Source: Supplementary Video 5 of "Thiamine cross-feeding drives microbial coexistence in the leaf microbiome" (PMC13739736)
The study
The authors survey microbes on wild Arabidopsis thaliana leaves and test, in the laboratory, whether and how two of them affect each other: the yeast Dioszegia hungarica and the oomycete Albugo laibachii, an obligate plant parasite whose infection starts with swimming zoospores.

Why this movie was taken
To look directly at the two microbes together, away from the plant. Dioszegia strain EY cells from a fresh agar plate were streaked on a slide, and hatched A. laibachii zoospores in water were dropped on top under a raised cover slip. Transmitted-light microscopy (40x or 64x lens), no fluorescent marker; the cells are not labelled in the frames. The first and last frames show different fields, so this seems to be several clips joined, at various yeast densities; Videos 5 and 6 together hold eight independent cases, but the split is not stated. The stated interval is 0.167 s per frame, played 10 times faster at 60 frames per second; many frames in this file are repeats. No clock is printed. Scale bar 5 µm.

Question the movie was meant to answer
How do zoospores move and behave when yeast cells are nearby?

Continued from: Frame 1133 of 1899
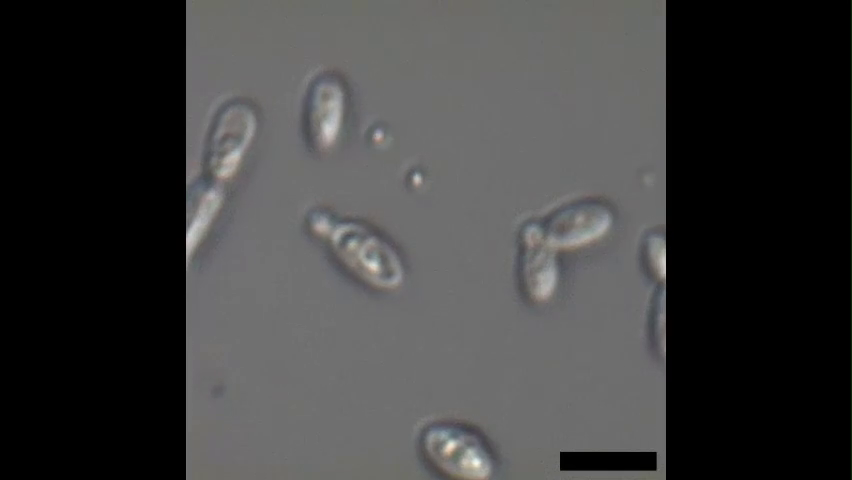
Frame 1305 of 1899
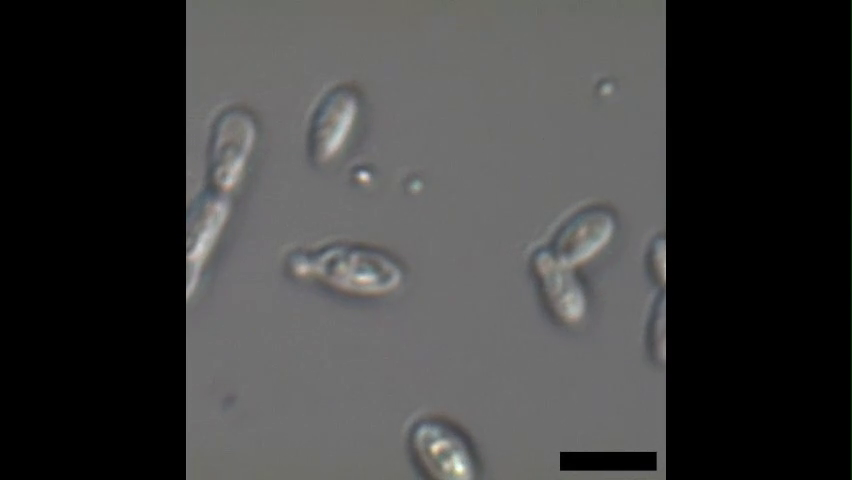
One presumed zoospore settles beside the single yeast: it comes to within about 1 µm of the flank, follows it for much of the interval, fading and recovering as it moves in depth, and ends about 1–2 µm beyond the lower end. The other roams by several micrometres over the same time and returns, and a third drifts in from the right margin, so the spheres share no heading and no current carries them.

The touching yeast in this field now look physically joined. Over what would be about 29 s, the two cells of the V turn anticlockwise together by roughly 20°, swinging partway back midway, while the angle between them stays near 100°. Cells in chance contact would be expected to turn separately. The knob stays on the pole of the lower partner, but whether this is mother and daughter not fully separated, or a budded cell stuck to a neighbour, remains open. The end-to-end pair at the left margin also shifts as a unit, its narrow junction intact.

The clearly budded mother swings about 25–30° with its bud in line, mostly early on, while the single yeast above it ends up turned clockwise, so thermal torque still explains the motion better than shared flow.

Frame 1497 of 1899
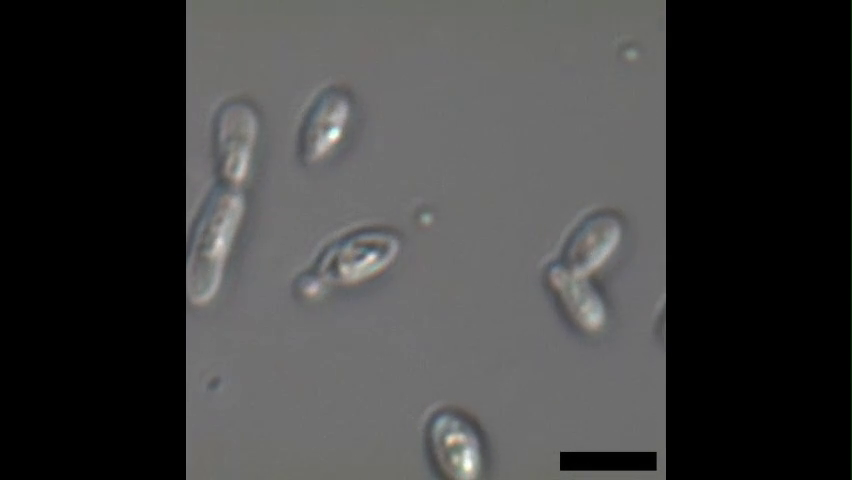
The presumed zoospores meet each other, then one goes back to the single yeast. Early on the two come within about 1 µm of one another, too close to say afterwards which is which, and part without pairing. One then returns to the yeast's flank, backs off by a micrometre, reaches its upper flank, and by the end appears as a bright spot over the cell, probably lying above or below it; contact cannot be told from overlap in depth.

The joined yeast keep moving as single bodies, which strengthens the case for a physical link. Over what would be about 32 s, the V-shaped pair first rocks clockwise, then swings back anticlockwise by roughly 20°, ending about 10° past its starting angle with the cells still near 100° apart and the knob in place. The end-to-end pair drifts slightly inward with its narrow junction intact, revealing a lower cell about 6 µm long; incomplete separation after budding would explain this best.

The budded mother turns steadily by about 40° anticlockwise with its bud in line, while the single yeast rocks upright and tilts back. These differing paths still favour thermal torque.

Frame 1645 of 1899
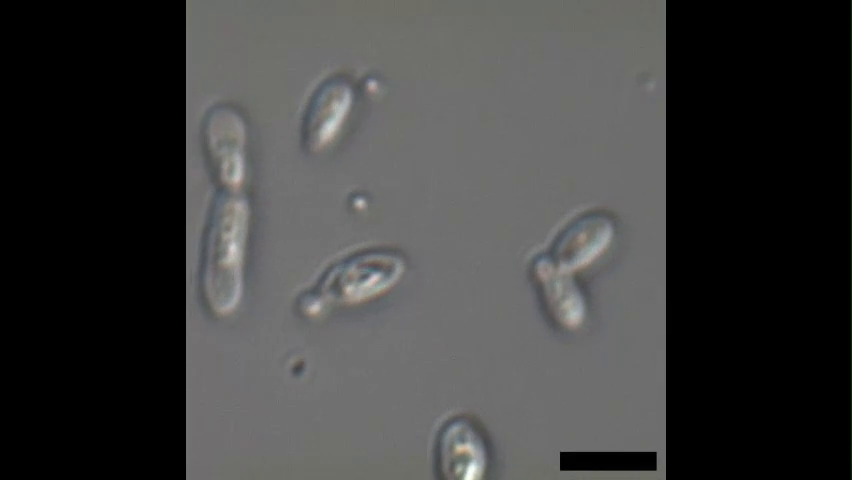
The presumed zoospore stays with the single yeast but at no fixed site. It slips off the flank, crosses over the cell again, then moves along and away from its side before ending at the upper tip. The bright spot over the cell was therefore the sphere in front of or behind the yeast, not a granule inside it, and nothing shows it entering or fusing with the cell. Weak attraction would fit, but so would a small body diffusing close by.

Two other spheres travel about 3–5 µm in opposite directions over what would be about 25 s, arguing against a current and showing how far a free one gets while the first stays near its yeast.

The yeast doublets still move as rigid units, each on its own course, as incompletely separated cells buffeted by water would. The end-to-end pair turns about 10° anticlockwise with its narrow junction and slight bend preserved, while the V-shaped pair turns clockwise by a similar amount and keeps its angle and knob. The budded mother mainly slides down by about 1 µm, its bud in line. These opposite turns again fit thermal motion.

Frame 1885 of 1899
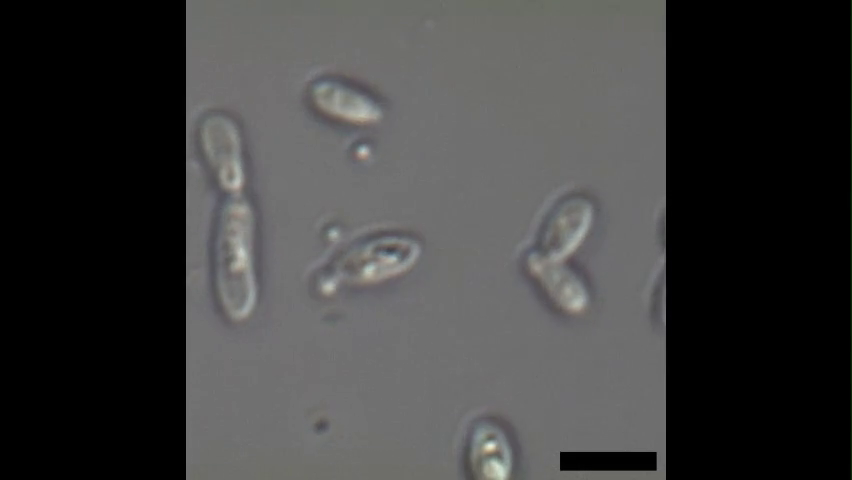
The presumed zoospore makes its longest contact-range stay yet. It leaves the single yeast's upper tip, comes back to the flank, travels down it and stays near the lower tip for about 13 s at the stated interval, even as that tip moves, before the gap widens to over 1 µm. It has kept within about 3 µm of this yeast for the whole clip. At its mobility, diffusion alone would allow that in only about 3–12% of cases, so weak attraction becomes plausible, though a field chosen for a close pair would give the same impression.

A second sphere reaches the budded mother's flank at the end. A small elongated body appears at the end-to-end pair's lower tip and drifts toward the mother; it could be a bacterium.

The yeast remain passive. The single cell turns anticlockwise by roughly 95° over what would be about 40 s, mostly in the second half. The V-shaped and end-to-end pairs also turn slightly anticlockwise with their joints intact, but the V shifts left while the budded mother moves about 1 µm up and right, so a uniform current does not fit. The body edging in at the right margin has a yeast-like rim but is cut off.

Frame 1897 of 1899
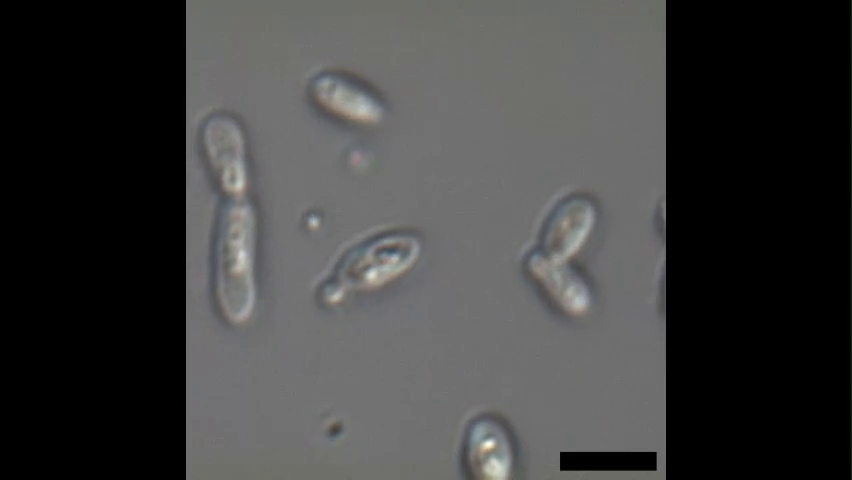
The yeast barely change over these last 2 s or so, and only the small bodies move appreciably, as diffusion would predict. The presumed zoospore beside the budded mother leaves her flank by about 1 µm, while the dark speck lower down moves roughly 0.7 µm the opposite way. The one near the single yeast shifts only about 0.5 µm and fades as it changes depth. With no common heading, there is still no sign of a current, and none of these steps needs a beating flagellum.

The single yeast tilts a few degrees, while both joined pairs nearly hold their positions with their junctions intact. The bud on the mother looks rounder at the end, but 2 s is too short for growth, so a slight roll or change of focus explains it.

The clip ends with the presumed zoospores still close to yeast but free. If they are zoospores, they approach, linger and leave without the fast runs expected of healthy swimmers; whether Dioszegia causes that cannot be judged without zoospores filmed alone.

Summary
The system pairs a non-motile, budding yeast with small free spheres that are probably what the authors call zoospores: in companion clips captioned as one zoospore with one or three yeast, a similar sphere is the matching object. Four fields follow one another, at about 0–65, 65–148, 148–188 and 189–317 s by frame number; repeated frames would make the true times shorter. In the first, one sphere wanders freely, reaches a yeast and hovers there. In the second, a sphere stays by a 6–7 µm elliptical cell, probably a large yeast, then comes away, while another visits a smaller yeast. In the third, a sphere passes over a budding mother and keeps returning to her. In the fourth, one sphere stays near a single yeast while others roam. The yeast turn and tip passively, buds rigid on their mothers, and no bud visibly grows or detaches. Opposite turns and reversals favour Brownian motion over a current.

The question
If the spheres are zoospores, they wander, meet yeast, pass over or along them, linger for seconds to tens of seconds, and usually drift off and return. None sticks for good, bursts, encysts visibly or enters a yeast. I see no directed swimming: free spheres take uncorrelated steps, and their mean squared displacement grows in proportion to time over the first several seconds, at roughly 0.1 µm²/s by the stated interval, with no excess over diffusion. Phytophthora zoospores are about 9 by 5 µm and swim at over 100 µm/s (PMC9068220). So the spheres are either zoospores that are not swimming normally, or other small particles; their identity rests on the companion captions, not on visible flagella. There is no zoospore-only clip, so the movie cannot show that yeast slow or attract them. Zoospores filmed alone, and at several yeast densities, would be needed.

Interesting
First, spheres stay near yeast longer than I expected (frames 285–389, 393–609, 889–1129 and 1133–1897). Diffusion alone would keep a sphere so close in roughly 3–40% of cases, lowest for the last field, so weak attraction or a sticky capsule is possible; confidence is low, because fields may have been chosen for close pairs. Tracking inert beads of the same size around live and washed yeast would test it.

Second, the spheres are under 1 µm, about a sixth of the length of a 4 µm yeast. They could be shrunken zoospores, fragments, bacteria or debris; confidence in any one is low. A flagellar or membrane stain, or an Albugo-specific probe, would settle it and decide how the movie is read.

Third, some yeast stay joined as rigid doublets, including a V held near 100° with a knob on one partner (frames 1133–1897). Delayed separation after budding is likely and might help clusters hold to leaves. I am fairly sure of the linkage, less of its cause. Chitin staining for bud scars and septa, plus longer time-lapse, would distinguish it from adhesion.

